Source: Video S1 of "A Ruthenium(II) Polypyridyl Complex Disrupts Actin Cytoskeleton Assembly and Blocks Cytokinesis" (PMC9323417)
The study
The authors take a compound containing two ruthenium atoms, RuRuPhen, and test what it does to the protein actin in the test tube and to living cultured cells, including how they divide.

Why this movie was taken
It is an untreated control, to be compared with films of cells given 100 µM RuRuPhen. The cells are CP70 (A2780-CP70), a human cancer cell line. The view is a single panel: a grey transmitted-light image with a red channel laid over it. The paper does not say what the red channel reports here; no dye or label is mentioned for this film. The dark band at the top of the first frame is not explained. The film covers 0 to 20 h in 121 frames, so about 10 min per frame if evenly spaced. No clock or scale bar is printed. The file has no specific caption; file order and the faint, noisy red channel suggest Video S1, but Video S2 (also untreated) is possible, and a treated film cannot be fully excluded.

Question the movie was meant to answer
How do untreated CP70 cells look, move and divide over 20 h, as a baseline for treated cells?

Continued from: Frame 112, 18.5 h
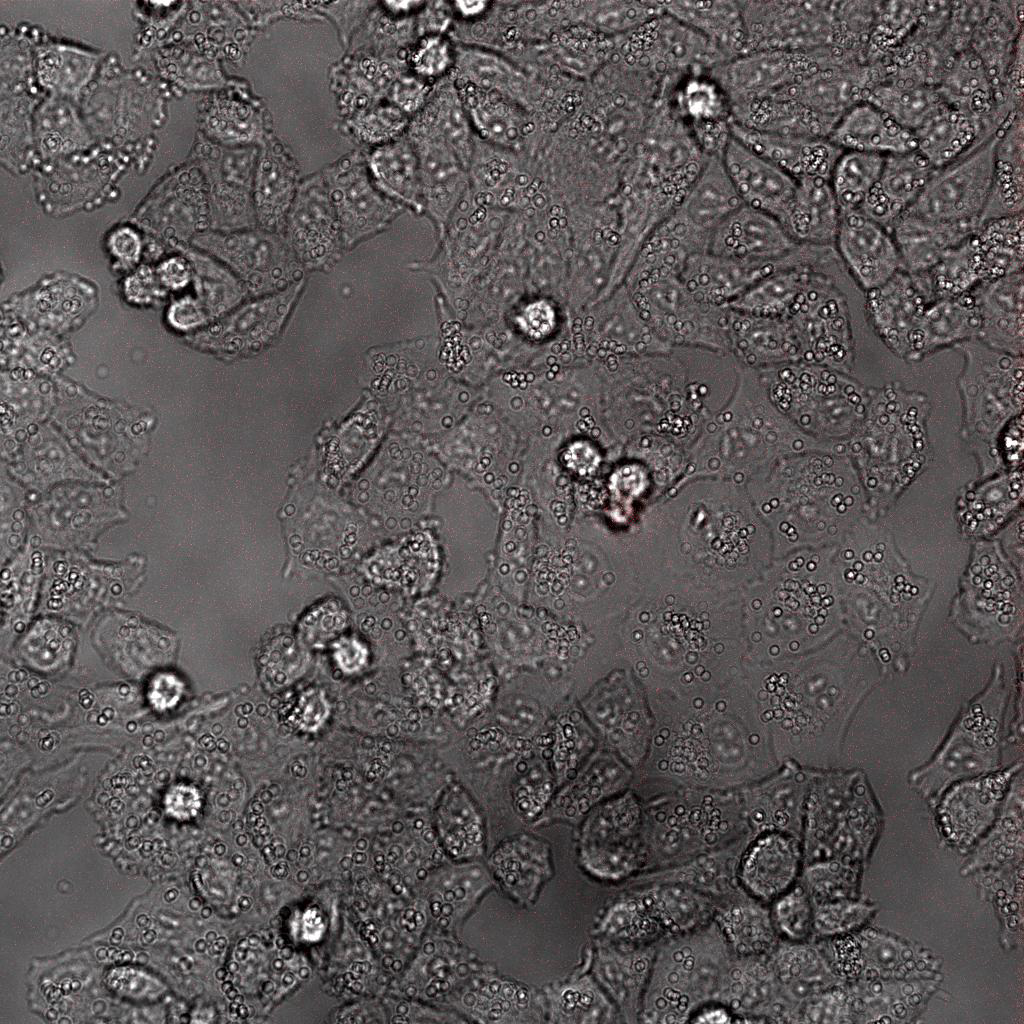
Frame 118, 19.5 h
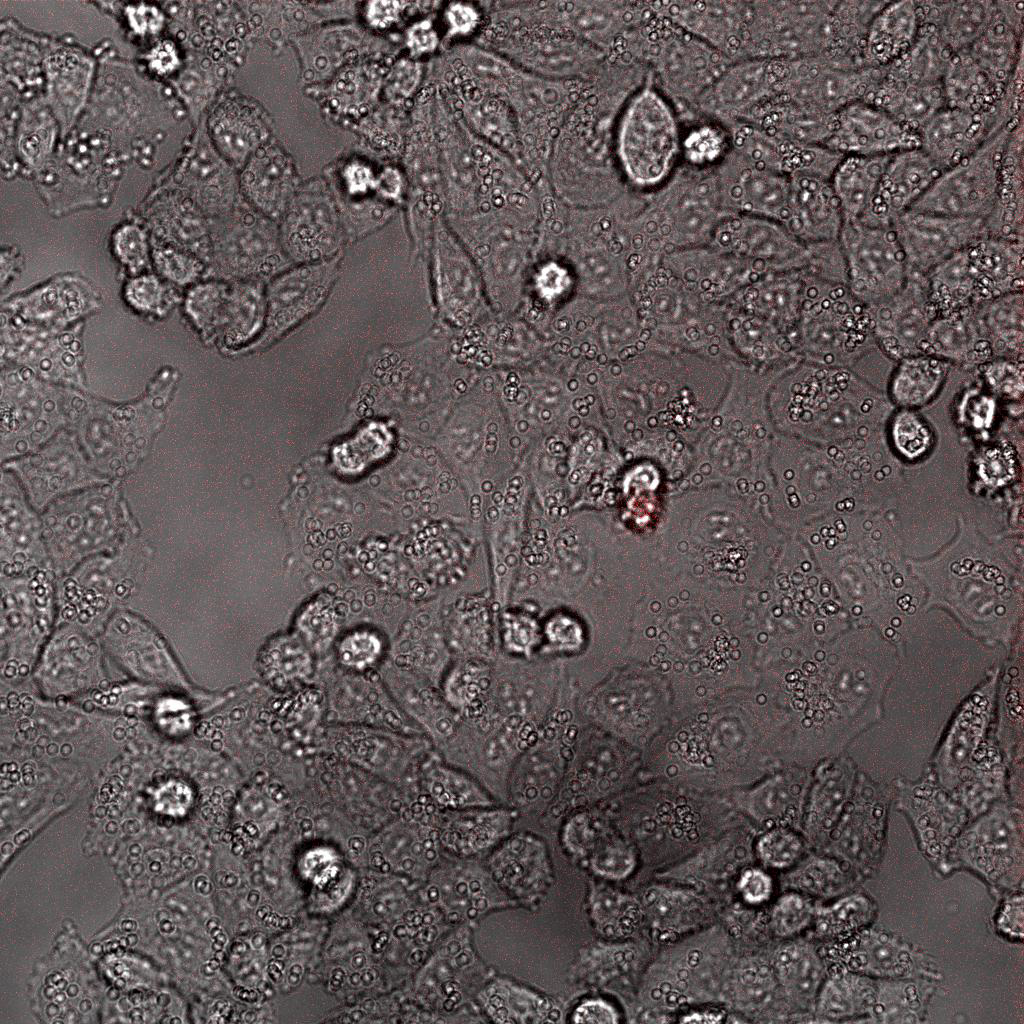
CP70 cells are still entering mitosis throughout the nearly joined sheet, and one is caught mid-cleavage. At the central sheet's margin facing the open gap, a spread cell drew in by 19.0 h, became lens-shaped at 19.2 h and spherical at 19.3 h, and is now a pinched dumbbell, as a constricting actomyosin ring would produce. The cells below the clumps and near the right edge were large spheres at 19.2 h and are pairs now. Another, at the upper-left island's edge, stayed round from 18.8 to 19.0 h and split by 19.2 h. A long upper-island cell narrowed over most of an hour, then abruptly became a sharp-rimmed oval, probably entering mitosis.

Respreading also continues: the small bright cells at the upper-left island have flattened into it. The bright body beside the clump-bearing one, a daughter of the 16.2 h division, spread abruptly by 18.8 h, so it was viable after all, despite my earlier doubts. Its clump-bearing neighbour remains round, and several other bright spheres persist; they may be delayed, arrested or dying.

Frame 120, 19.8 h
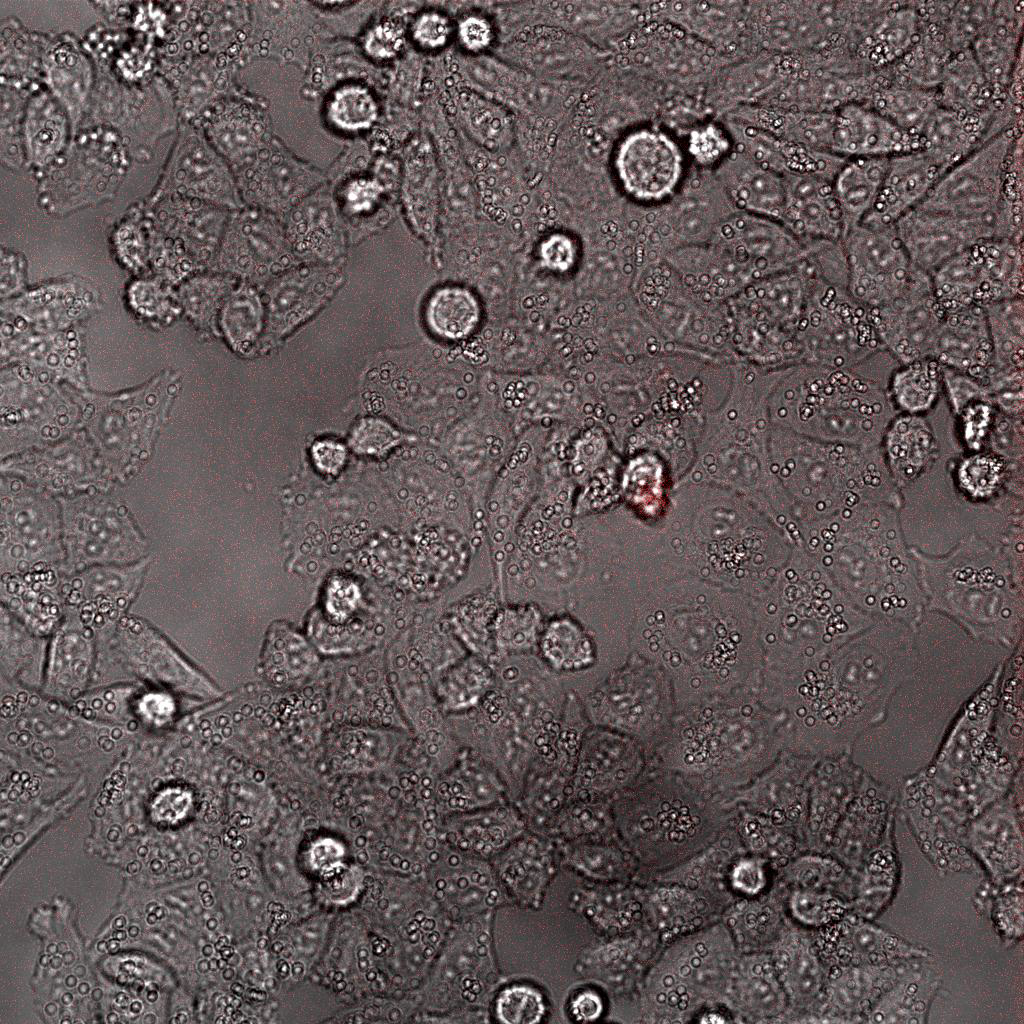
CP70 cells remain fully mitotic as the film nears its end, and rounding, cleavage and early respreading all fit within this short interval. The pinched dumbbell at the central sheet's margin was two separate spheres by 19.7 h. One daughter is now flattening and extending a pointed process over its neighbours while its sister stays round, so protrusion resumes within about 20 minutes of ring closure. The long upper-island cell has gone from oval to a large sphere, supporting mitotic entry, although it is not yet cleaved.

Rounding can also be abrupt: a spindle-shaped cell beside the open gap was a sphere by 19.7 h, with a thin process still trailing behind it. That process is no longer visible, probably as cortical contraction pulled the last attachment in. Another flat cell at the lower edge rounded by 19.7 h, and a sphere appeared in the upper-left cluster by 19.8 h.

The pairs below the clumps and near the right edge are losing their brightness as they flatten. The clump-bearing cell, round since about 15.0 h, and several old bright spheres still have not spread. Some may be arrested or dying, but roundness alone does not show it, because other cells here flattened after waiting hours.

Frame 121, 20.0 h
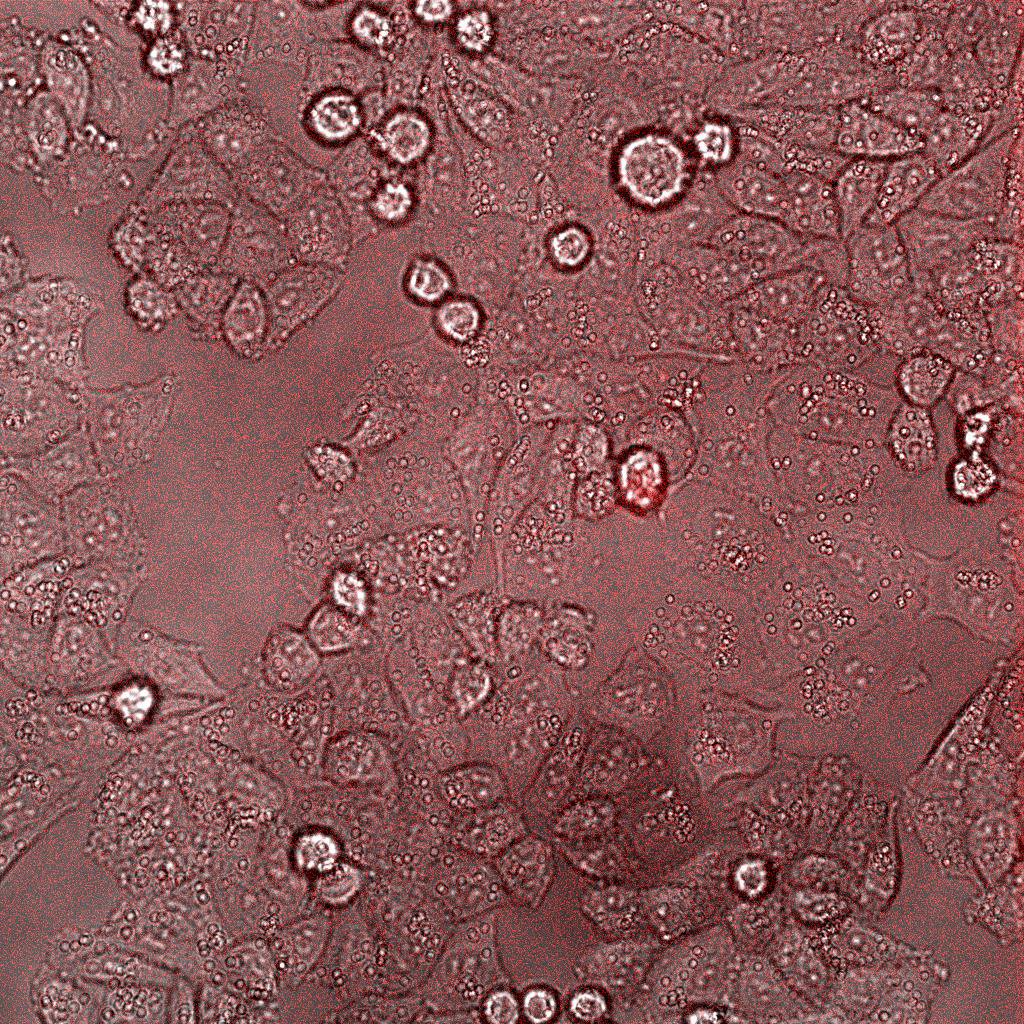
CP70 cells end the film still dividing rapidly, and ten minutes is enough for cleavage. The sphere beside the open gap, a flat spindle shape before 19.7 h, is now two touching round daughters, and the lower-edge sphere has also split. In the upper-left cluster, a narrow tapered cell has vanished from its place and a full-sized sphere sits beside the existing one. Abrupt mitotic rounding fits better than division, because daughters should be smaller.

Respreading continues alongside this: the lagging sister at the central sheet's margin has lost its sharp rim and is roughening as it flattens. The very large sphere remains uncleaved, which is unremarkable so soon after rounding. Its diameter is about 1.2 to 1.3 times that of other mitotic spheres, roughly twice the volume, so it could carry extra chromosomes.

The clump-bearing cell is smoother and rounder but still unspread; the field-wide red rise is probably an imaging change. Overall, this culture grew from loose islands to a nearly continuous sheet, with one large gap still open, through repeated rounding, cleavage and respreading, with a few persistent round cells.

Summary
CP70 cells grew from loose islands covering roughly 45% of the field at 0.5 h to about 80% by 15 h, and to a nearly continuous sheet with one large gap by 20.0 h, through repeated division combined with spreading and crawling. A flat cell withdraws its margin, rounds, cleaves and respreads. The isolated spiky cell was a sphere by 0.8 h, two cells by 1.2 h and flat by 1.8 h, and most later divisions took about 20 to 40 minutes from rounding to cleavage. In other animal cells, cortical actomyosin drives rounding and a contractile ring drives cleavage (PMC3763371), and actin protrusion with new adhesions drives respreading; none of these was labelled here. Metaphase-like bars at 11.5 h preceded division by 11.8 h, and a pinched dumbbell at 19.5 h was two cells by 19.7 h. The upper islands met by 5.2 h, and daughters bridged a gap at 17.0 h. Some daughters blebbed yet flattened normally. Others stayed round for hours and then flattened abruptly, and a few never visibly spread. The fluorescent clumps persisted but changed hosts: they lay beside a dividing cell and its daughters, then on the unspread sphere from about 12 h, and by 16.2 h on a neighbour's daughter, as loosely attached debris would.

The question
The movie answers the question clearly for appearance and division, but only partly for movement. Untreated cells (assuming the film is correctly identified) are flat, granular and mostly joined in islands; compare 0, 7.7, 14.7 and 20.0 h. They round, cleave and usually flatten within about an hour, best seen at 0.8 to 1.8, 4.2 to 4.8, 11.3 to 12.5 and 19.5 to 20.0 h. They extend processes, trail tails and bridge gaps (10.2, 17.0 h), but crawling was not tracked, so no speed follows. Crowding hides lineages, so neither cycle length nor failure rate was measured. The baseline includes occasional delayed, persistently round cells. One film is a narrow baseline: the paper's next film, also untreated if file order holds, gained little cover (about 57 to 65%). Any effect of RuRuPhen needs the treated films and certainty about which film is which.

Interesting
First, several bright or compact round cells waited hours and then flattened within about 10 to 20 minutes: one by 5.8 h after at least three hours, one by 11.7 h and another by 13.7 h after about three hours each, one at far left by 15.2 h after about seven, and one beside the clumps by 18.8 h. One apparently unspread since 4.8 h even divided by 16.2 h, while a sphere at the lower island's bottom edge stayed round from about 8.8 h to the end. I am confident that long roundness can be reversible, less so of the long lineages in crowded places, and not of its cause. Lack of free substrate, delayed adhesion or arrest could each contribute. Annexin V, a caspase reporter, an adhesion marker and a DNA label would separate these.

Second, an unusually large cell rounded at 6.3 h and left two visibly unequal daughters by 7.0 h, and a sphere of about twice the usual mitotic volume remained uncleaved at 20.0 h. Polyploidy or multipolar spindles could explain both, but overlap and the film's end limit confidence. Live DNA and tubulin imaging, plus chromosome counts, would test this.

Third, neighbouring cells often divided within about ten minutes of each other, as at 11.7 to 11.8 and 12.2 to 12.5 h. They may be sisters with inherited cycle timing, or simply coincide in a busy culture. Confidence is moderate to low. Nuclear tracking over two generations, compared with randomised pairs, would decide.

